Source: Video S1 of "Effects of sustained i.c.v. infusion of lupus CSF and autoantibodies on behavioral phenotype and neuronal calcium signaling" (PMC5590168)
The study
The authors test what cerebrospinal fluid (CSF) from patients with central nervous system lupus (CNS SLE), and purified brain-reactive antibodies, do to mouse behaviour when infused into the brain and to calcium in cultured mouse neurons.

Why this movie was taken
It is part of the calcium imaging of primary hippocampal cultures from newborn mice, used after 7-10 days in vitro (the caption calls them adult neurons). Cells are loaded with the calcium dye Fluo-4 AM (brighter when calcium rises); both neurons and astrocytes take it up. Single widefield epifluorescence view, 25x objective, pseudocoloured by intensity (dark blue appears lowest). CSF from CNS SLE patient 4, diluted 1:25, is applied at 0, washed out from about 5 min, and high-potassium solution (50 mM, depolarizing) is given at about 8 min. Acquisition is stated as one image per second; the red clock appears to be min:s, from -01:11 to 08:30. No scale bar.

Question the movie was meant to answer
Does intracellular calcium change in these cells during CSF application, wash and high potassium, and if so in which cells, when and for how long?

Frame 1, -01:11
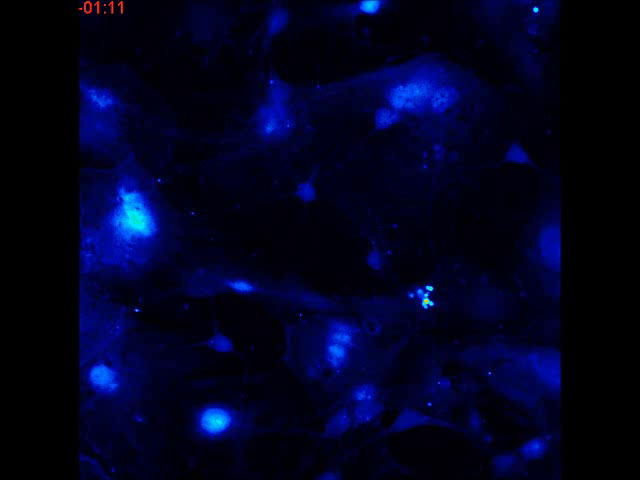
This is a mixed hippocampal culture at rest, about a minute before CSF arrives. Small, compact or triangular cell bodies with thin tapering processes are probably neurons. Broad, flat cells with dim spreading cytoplasm and a brighter centre are probably astrocytes, though shape alone cannot settle identity.

Both cell types normally keep cytosolic calcium near 100 nM by pumping it out of the cell or into the endoplasmic reticulum. Neurons raise it mainly through voltage-gated channels and NMDA receptors, whereas astrocytes rely largely on IP3-triggered release from stores. Patient CSF could engage either route through autoantibodies, but also through transmitters, ATP or ions, so a response would not by itself identify the active component. High potassium later tests which cells are excitable, because depolarization opens neuronal calcium channels.

Most presumed neurons now show low, even Fluo-4 signal, consistent with resting calcium. A few thick or rounded cells, including one large flat cell with a bright centre, are brighter. With a single-wavelength dye, that may reflect cell thickness or dye loading as much as calcium. The very bright granule cluster is probably debris or dye trapped in a dying cell. One frame cannot reveal spontaneous activity, so each cell must serve as its own baseline.

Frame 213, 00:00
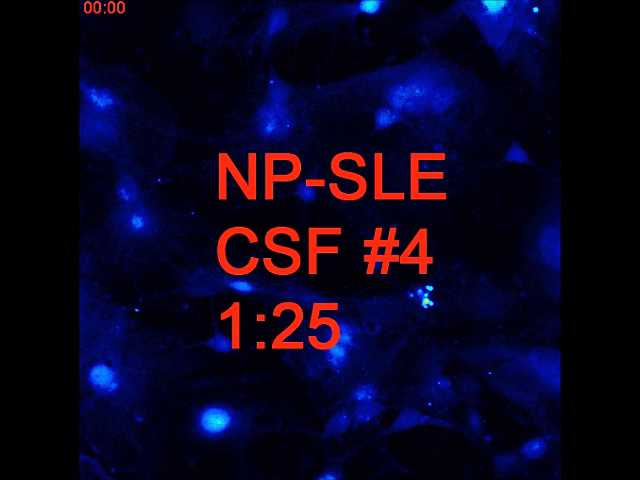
Before any CSF arrives, the presumed astrocytes are already producing spontaneous calcium transients, one cell at a time. The large flat cell that was bright at the start falls to baseline by about -00:47, leaving only two small bright spots, so its earlier brightness was largely elevated calcium rather than thickness or dye loading, as I had allowed. A broad cell at the opposite edge is high by -00:59, falling at -00:47 and near rest by -00:36. The big flat cell beside a small neuron-like soma also dims, more modestly.

Elevations lasting roughly 10-25 s suit IP3-driven store release followed by reuptake through SERCA pumps, though this movie does not test that mechanism. The lack of synchrony argues against a shared stimulus.

The presumed neurons stay steady, although brief transients could be missed at this sampling. Another broad cell at the upper edge is bright as the CSF label appears; given this background activity, and the time solution needs to reach cells, it is probably spontaneous too.

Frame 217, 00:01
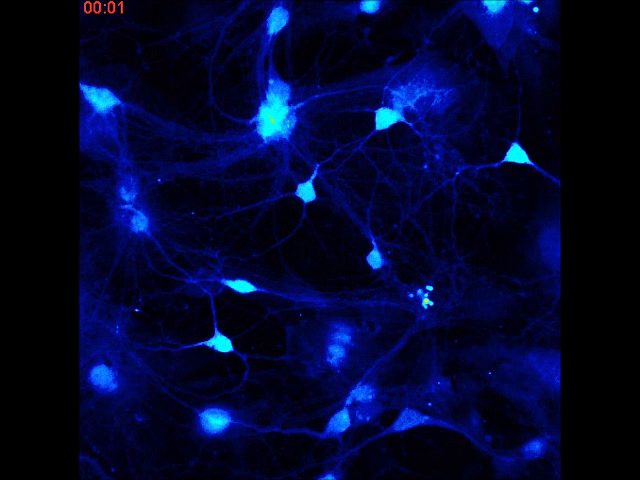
The neurons have flooded with calcium almost together. Within one clock second, the compact cell bodies across the field brighten sharply in Fluo-4, and calcium also rises along their processes, revealing a network that was nearly invisible at rest. The rise is graded: the upper cluster and several triangular or spindle-shaped cells are strongest, while the broad triangular soma near the lower edge rises less and a rounded cell at the left barely changes.

The broad flat cells mostly hold their previous level, including the one already bright at the upper edge, which supports reading its signal as spontaneous.

Such speed and reach suit depolarization opening voltage-gated calcium channels, probably with glutamate receptors and synaptic firing spreading it. After a quiet minute, the timing points to the CSF, but a chance network burst or a solution-exchange effect remains possible. It does not show that autoantibodies are responsible; glutamate or ions in the CSF could act this fast.

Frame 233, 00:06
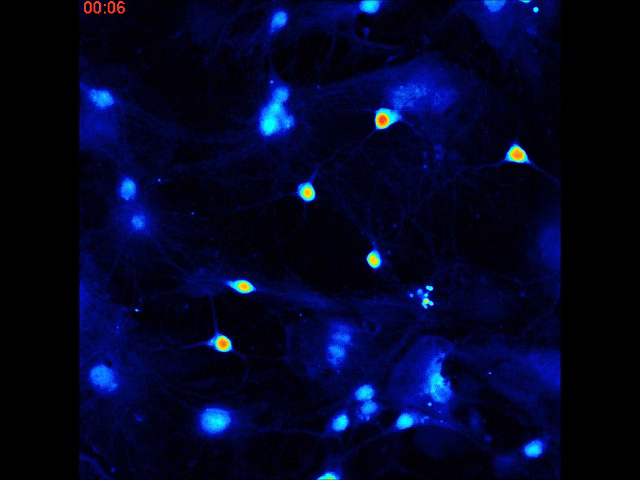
The neurons reach their calcium peak at about 00:03-00:04 and are already clearing it by 00:06, so this is a brief surge rather than a sustained overload so far. Processes fade toward rest while six compact somata remain high; thin neurites have more pump-bearing membrane per unit volume and can empty faster. In the somata, the signal shifts from fairly even to a rounded central core, suggesting calcium entering and lingering in the nucleus, although a thicker cell centre also looks brighter in widefield. The upper cluster falls sooner, so recovery differs between cells.

The broad triangular soma that I called a weak responder was only earlier in its rise: it climbs strongly by 00:03, then declines.

A large flat cell beside that soma, probably an astrocyte, begins to brighten around 00:05 and is clearly elevated by 00:06. That lag fits IP3 release triggered by neuronal glutamate or CSF, but a spontaneous transient remains possible, since other flat cells barely respond.

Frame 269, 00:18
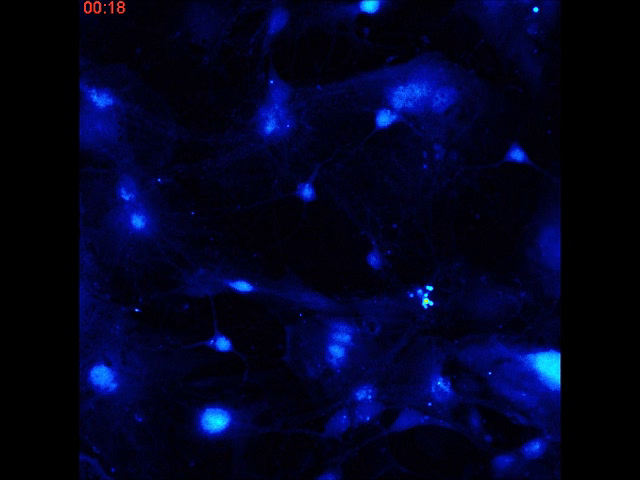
The neurons recover from the surge while CSF is presumably still present, so most of the calcium entry stopped without washout. The six compact somata lose most of their excess Fluo-4 signal by about 00:10, then decline more slowly toward rest by 00:18. This fits closure of channels followed by calcium extrusion and store uptake, with release from buffers, including the dye, probably stretching the tail. A faint echo interrupts the decline at 00:12: neurites across the field, the upper cluster and several other somata brighten together within a second, by only a few percent of the first surge, and fall again. The network can therefore still fire as one, but weakly, as expected if receptors, channels or transmitter release have partly desensitised.

Activity also shifts to the presumed astrocytes, one at a time. The large flat cell near the broad triangular neuron peaks around 00:08 and is mostly recovered by 00:18, while its neighbour at the culture's edge of view starts rising around 00:12 and is still bright. That order could reflect ATP or gap-junction signalling, but the neighbour brightens most on the side away from the first cell, and a delayed or spontaneous transient remains plausible. A rounded cell near the lower neurons stays high throughout, unlike them.

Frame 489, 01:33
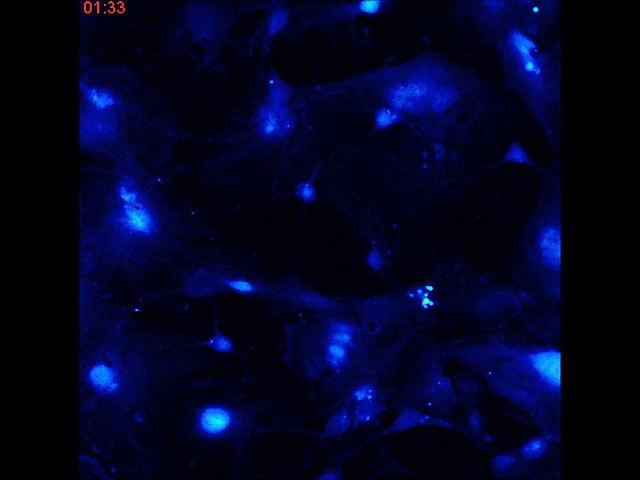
The neurons finish recovering by about 00:35-00:45, then some load calcium again, slowly, while CSF is still present. The central small soma and the triangular one next to the spindle-shaped neuron climb from about 00:50 and level off near 01:20, clearly above their earlier rest; other small somata rise less, and the packed lower ones hardly. This second rise takes tens of seconds and stays far below the surge. It suits a weak tonic drive, such as low-rate firing or persistent receptor activation, although drift in dye signal could contribute. No further network-wide burst appears.

Among the flat cells, transients now repeat. The left-hand cell with two bright spots peaks near 00:30, rests by about 01:00 and is high again at 01:33. The edge cell that was high at 00:18 settles by 00:43 and peaks again near 01:28. Repetition after full recovery suits IP3-driven release, SERCA refilling and renewed release. In the upper corner two separate cells fire in turn, the one at the upper edge near 01:17 and an elongated neighbour near 01:30, so this is not one wave crossing a cell. Several flat cells peak between 01:28 and 01:40, but spread between them is unproven. Since such transients preceded CSF, any effect would be on their frequency, which this short baseline cannot establish.

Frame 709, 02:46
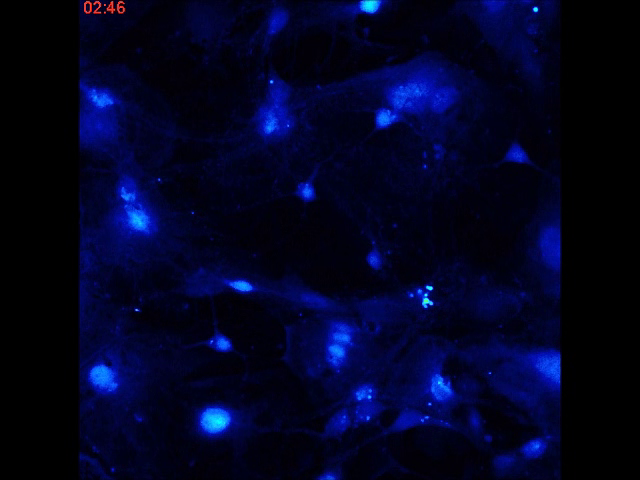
Calcium in the neurons keeps creeping up in CSF, without a second burst, while the presumed astrocytes go on cycling. The central small soma and the triangular one next to the spindle-shaped neuron hold their raised Fluo-4 signal and gain a little more, and from about 02:20 the lower somata, including the broad triangular one, begin to rise too. Such a shared, slow rise favours a persistent weak drive over complete desensitisation, though slow dye or baseline drift remains possible.

The flat cell near the broad triangular neuron peaks near 01:43, is nearly recovered by 01:57, and peaks again near 02:43. Its neighbour at the edge of view peaks first each time, near 01:28 and 02:33. Both cells thus repeat about once a minute, a pace that fits IP3-driven release followed by store refilling and receptor recovery. The lag of 10-15 s hints at coupling by ATP or gap junctions. Yet the order was reversed just after CSF arrived, so two independent oscillators with similar periods could explain it.

Other flat cells keep different schedules: the left-hand one is strong near 01:40 and rising again by 02:46, the upper-edge cell fires near 02:05, and a small cell in the same corner fires strongly near 02:20, while their elongated neighbour stays quiet. The clustering around 01:33 therefore looks like partial overlap rather than a culture-wide wave.

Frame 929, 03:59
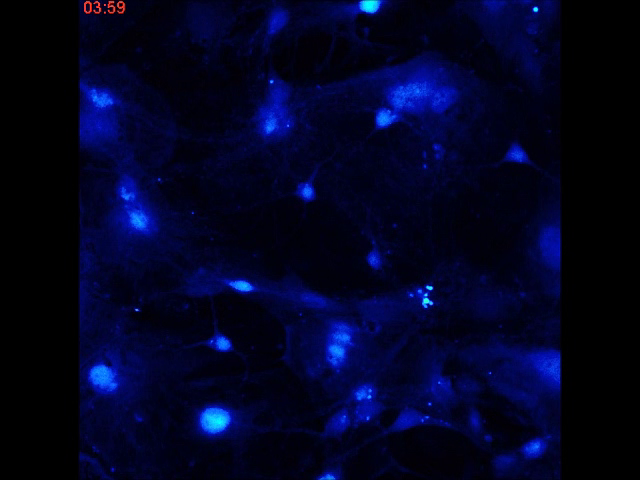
The neurons stay raised above their post-surge rest four minutes into CSF, and one of them now fires on its own. At 03:08 the isolated triangular soma toward the upper corner brightens within a second and decays over roughly 5-10 s, while no other soma joins. That speed suits a short spike burst opening voltage-gated calcium channels, and its restriction to one cell means the network is not being driven as a whole. Elsewhere the somata hold or slowly gain Fluo-4 signal, consistent with continued weak excitation.

The presumed astrocytes continue their slow rhythm. The flat cell near the broad triangular neuron recovers by 03:10, begins to brighten at 03:35, peaks near 03:42 and is almost at rest by 03:59, again about a minute after its last peak. This peak is weaker than the one near 02:43, perhaps because its stores refilled less fully or IP3 production fell. Its edge neighbour now peaks at almost the same moment and is falling by 03:59, so the lag is not fixed. The left-hand cell peaks near 02:55, settles by about 03:30 and has no clear new rise by 03:59. Its slower schedule supports cell-specific pacing, with at most local coupling between the edge pair.

The rounded cell near the lower neurons stays bright, perhaps slightly more so, which could mean poor calcium clearance.

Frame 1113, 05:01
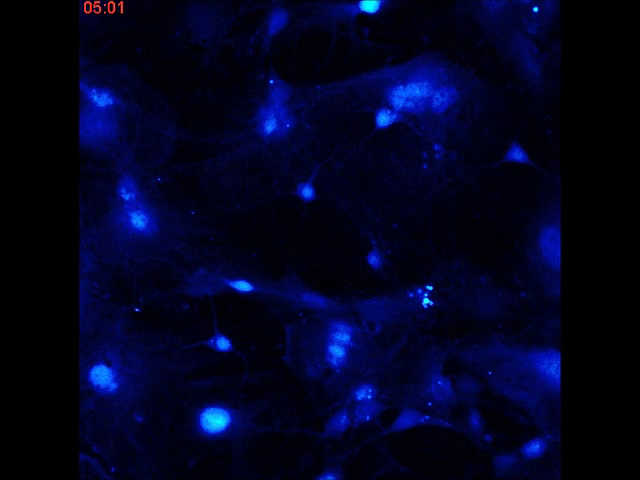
By the end of the CSF period many neurons carry more calcium than they did just after the surge, and the isolated triangular soma fires twice more, at 04:04 and 04:39. Each event rises within a second and decays over about 5-10 s in that cell alone, like its first. The central small soma, the triangular one next to the spindle-shaped neuron and the packed lower somata sit at or near their highest level since 00:45. CSF thus seems to leave a low, lasting excitation after the brief burst, although this movie cannot separate it from baseline drift so far.

The flat cell near the broad triangular neuron is quiet until about 04:30, peaks near 04:44 and has nearly recovered by 05:01, its fourth roughly one-minute cycle. Its edge neighbour peaks later, near 04:52. The order has therefore reversed, which weakens my suggestion that the edge cell leads and favours two independent oscillators drifting in phase, though weak coupling remains possible. Each cell probably sets its own pace through IP3 production and store refilling.

The left-hand cell makes a low, broad rise peaking near 04:28 instead of a sharp transient, and upper-edge and upper flat cells also rise weakly, so most rhythms are damping rather than stopping. Weaker IP3 drive, poorer store filling or dye bleaching could each reduce the peaks.

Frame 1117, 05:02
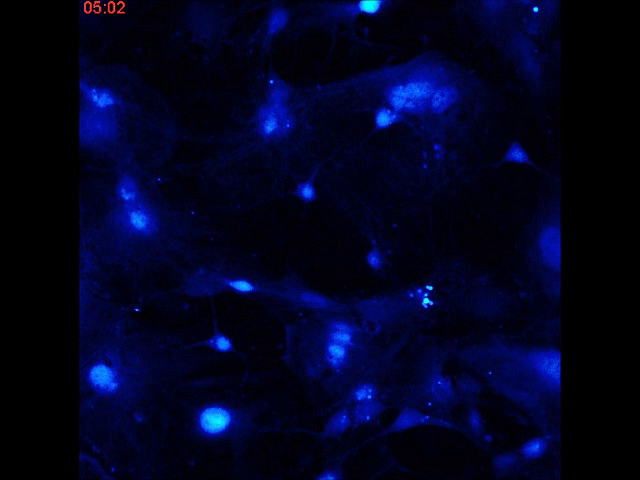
The neurons begin to lose calcium as soon as the wash is due, with no new burst. Fluo-4 starts to slip in most small somata and in the packed lower ones within this second or so, and the web of processes dims a little as well. A diffuse haze over the whole field has just dropped too; it built up during CSF, so it may be out-of-focus neurites or fluorescence in the bath, and either way its abrupt loss suggests that the solution has changed. The neuronal falls are still small, so they need to continue before they can be separated from that change in background.

The contrast with CSF onset is useful: there the neurons flooded within about a second, whereas a second exchange of solution now lowers their calcium instead. A purely mechanical effect of flow becomes a less likely cause of the first surge, although the two applications may not have been identical.

The edge astrocyte, still partly elevated, keeps falling slowly, and the flat cell near the broad triangular neuron stays close to rest, as expected of store-based transients that do not follow the bath second by second.

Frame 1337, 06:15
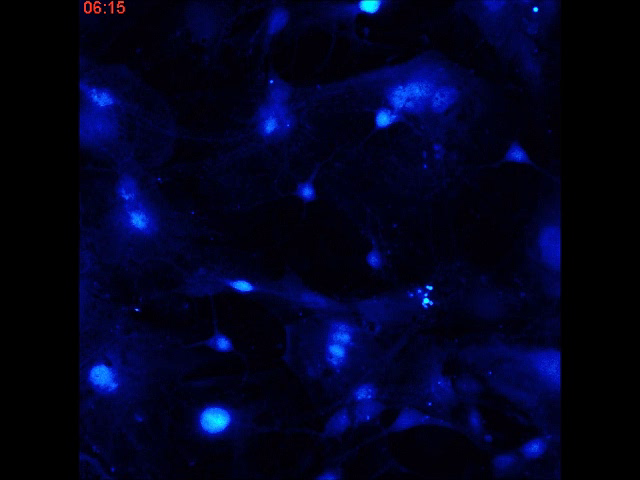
The neurons let go of part of the calcium they had built up in CSF. Within 5-15 s of the wash, Fluo-4 falls in the central small soma, the triangular one next to the spindle-shaped neuron, the packed lower somata, the broad triangular one and the isolated triangular one, whose solitary transients also stop. The spindle-shaped soma falls less, and the triangular one beside the upper flat cells hardly at all. The falls outlast the one-second drop in background haze and mostly spare the rounded cell, so they probably mean that a weak drive was removed, whether CSF or transmitter that had gathered in the bath. Some somata stay above their pre-CSF level, and a few begin to creep up again. No network surge occurs, which makes a mechanical trigger for the first one unlikely.

The presumed astrocyte near the broad triangular neuron is still cycling: bright around its centre near 05:50, mostly recovered by 06:03 and near rest by 06:15. This fits continued IP3-driven release and SERCA refilling, and suggests that its rhythm does not need CSF. Its edge neighbour makes only a faint swell near 06:00, and the flat cell beside the spindle-shaped neuron a small transient near 05:44. These separate timings further favour independent oscillators over tight coupling.

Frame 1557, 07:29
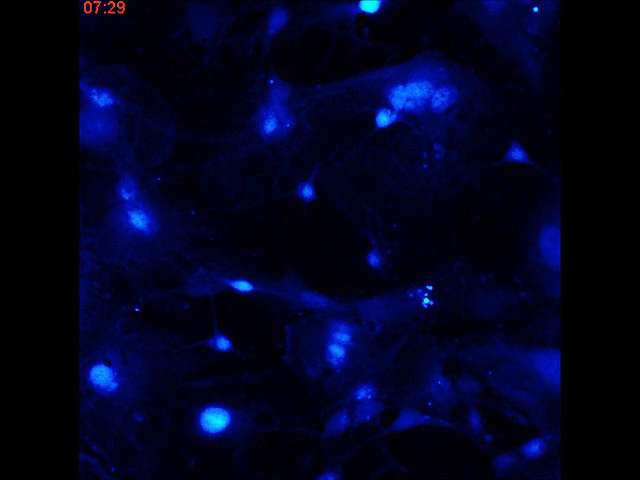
The presumed astrocytes still release calcium more than two minutes into the wash, but more sparsely, and no neuron fires a clear burst. The flat cell near the broad triangular neuron is quiet through 06:52, peaks modestly around its centre near 07:04, fades by 07:16 and is at rest by 07:29. This comes about 74 s after its last peak, against roughly 60 s in CSF and 66 s before that. Its rhythm is slowing and weakening, perhaps as IP3 drive or store filling falls.

The elongated upper-corner flat cell, without a clear transient since about 01:30, also peaks near 07:07 and recovers by 07:29. The edge neighbour lies between the two and shows no comparable transient, so their coincidence is probably chance rather than a spreading wave.

The neurons do not all hold a steady baseline. The central small soma, the one nearest the granule cluster and the isolated triangular one drift up again in wash, whereas the packed lower somata and the broad triangular one stay at their new low level. A slow rise that continues without CSF may reflect dye redistribution, light exposure or slowly rising resting calcium, so only the part of the earlier elevation that fell at washout can be linked to CSF. High potassium will show whether these cells can still respond strongly.

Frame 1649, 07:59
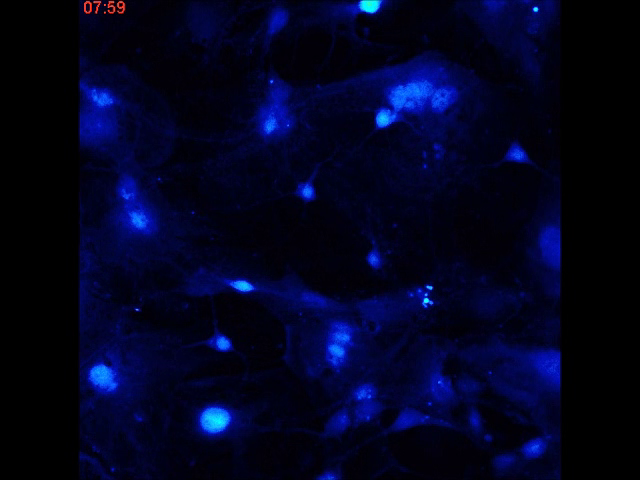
The culture is calm just before high potassium is due, apart from one presumed astrocyte that seems to be starting another calcium rise. The flat cell near the broad triangular neuron stays low through about 07:45, then brightens slightly around its centre by 07:54 and a little more by 07:59. The change is small, but it builds in the same place as its earlier transients, which also began with a gradual foot before the steep upstroke. With no upstroke yet, 55 s after its last peak, the interval will be longer than that, so this onset does not contradict a slowing rhythm. Calcium leaking or released slowly from refilling stores could produce such a foot.

The edge neighbour, the left-hand cell and the upper-corner cells show no clear new transient. The neurons make no synchronous rise, so nothing indicates that potassium has reached and depolarized them. Several small somata are still drifting slightly upward, while the lower ones hold steady. The rounded cell near the lower neurons remains high, as it has throughout.

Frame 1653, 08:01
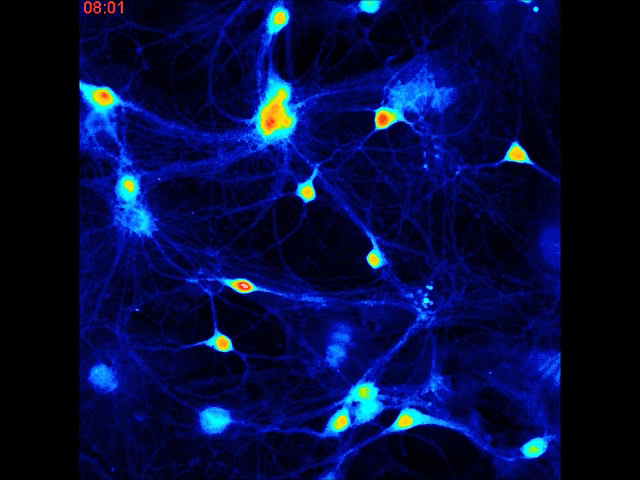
High potassium depolarizes the neurons, and calcium floods their somata and processes within about a second. At 50 mM outside, the potassium equilibrium potential shifts to roughly -25 to -30 mV, enough to open voltage-gated calcium channels directly; released glutamate probably adds NMDA receptor entry. Fluo-4 jumps in the upper cluster, the spindle-shaped cell and the triangular somata, and a dense web of neurites appears. The broad triangular neuron, which lagged after CSF, now responds immediately, as expected if every membrane is depolarized at once.

The neurons were therefore still strongly excitable, so the lack of network bursts later in CSF and in wash was not lost responsiveness. The fast onset also shows that solutions can reach the cells within about a second, which fits the prompt neuronal decline when the wash came on.

The flat cells' centres and the left rounded cell barely rise, fitting astrocytes with little voltage-gated entry; the texture over them is probably overlying neurites. The rounded cell near the lower neurons hardly rises either, so it is probably non-neuronal or unhealthy. The flat cell's incipient transient is not clearly progressing.

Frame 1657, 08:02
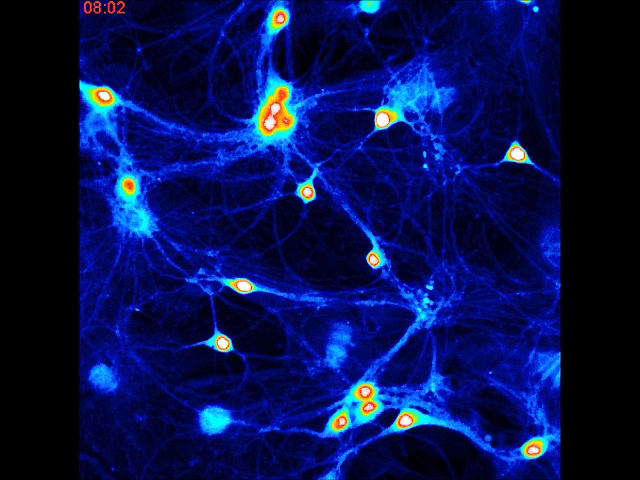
The neurons are still loading calcium in the second after potassium depolarizes them, so entry still outpaces pumps and mitochondrial uptake. Nearly every presumed neuronal soma climbs further, many to the top of the Fluo-4 scale, where saturation hides differences in peak. Neurites also brighten, with more branches appearing around the broad triangular neuron. Continuing depolarization probably keeps some voltage-gated channels open, even as others inactivate.

The cells differ in timing: two rounded somata packed among the lower neurons, weaker at 08:01, now rise steeply, as does the soma farther along the edge. A weak first second therefore does not exclude a neuron. The more isolated rounded cell still gains only slightly, so my non-neuronal or unhealthy label remains possible for it alone.

The strong central cores appear during the rise, so lingering nuclear calcium cannot be their only explanation; cell thickness, dye distribution or rapid nuclear entry could contribute. The flat cells change little beneath the brightening neurites, with no clear astrocytic transient yet.

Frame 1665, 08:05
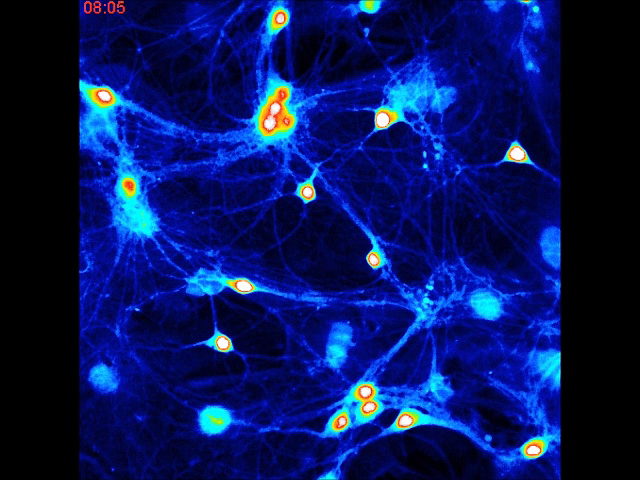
The presumed astrocytes now join the potassium response, 1-3 s behind the neurons. A broad oval cell beside the granule cluster, almost invisible at 08:02, brightens at 08:03, is strong by 08:04 and then levels off. The flat cell beside the spindle-shaped neuron rises at 08:04, and the edge and left-hand flat cells climb more gradually; patches in the upper corner also brighten by 08:05.

These separated cells rise nearly together, unlike their earlier one-at-a-time cycling, which points to a shared stimulus rather than a single spreading wave. Glutamate or ATP released by depolarized neurons could drive IP3-mediated store release, and the lag suits that, but direct potassium effects on astrocytes remain possible.

The neurons stay at or near the top of the Fluo-4 scale, with neurites still bright, so entry continues to offset clearance. The isolated rounded cell near the lower neurons and the compact cell cut off by the upper edge climb steadily second by second instead of jumping. That slow course resembles the astrocytes more than the neurons, so both are probably not neurons, though damaged neurons with few working channels are not excluded.

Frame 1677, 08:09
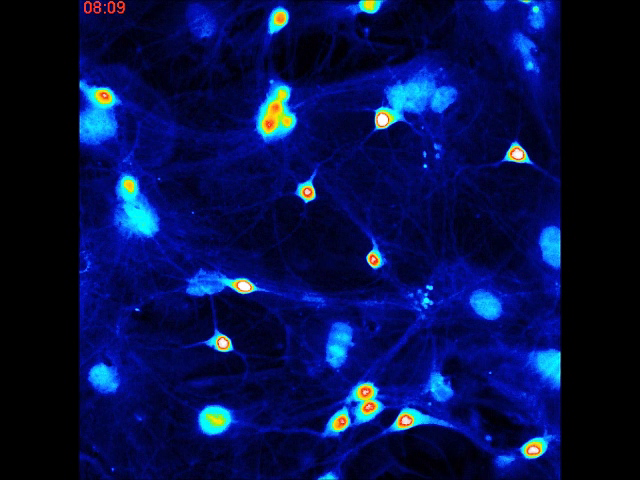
The neurons stop loading calcium and begin clearing it, thin processes first. Fluo-4 stays on a plateau to about 08:06, then the neurite web fades from 08:07 and has lost more than half of its rise by 08:09, while most somata have only started to fall. So abrupt and field-wide an end, about six seconds after the onset, suggests that the potassium was leaving and the membranes repolarized, closing calcium channels. Channel inactivation alone would probably be more gradual, but the movie does not show when the solution was removed.

Neurites again empty before somata, as after CSF, supporting the surface-to-volume explanation. The upper cluster also leads again, while the spindle-shaped soma and some triangular ones remain at the top of the scale, where saturation may hide early decline.

The presumed astrocytes stay high, and one near the upper edge has risen since about 08:06. Their broad bodies remain bright once the overlying neurites fade, so that calcium is their own. The isolated rounded cell reaches its highest level at 08:08-08:09, and the compact cell at the upper edge is still climbing while the neurons fall, so their calcium does not simply follow neuronal depolarization. Persistence beyond neuronal entry fits continuing store release or slow clearance.

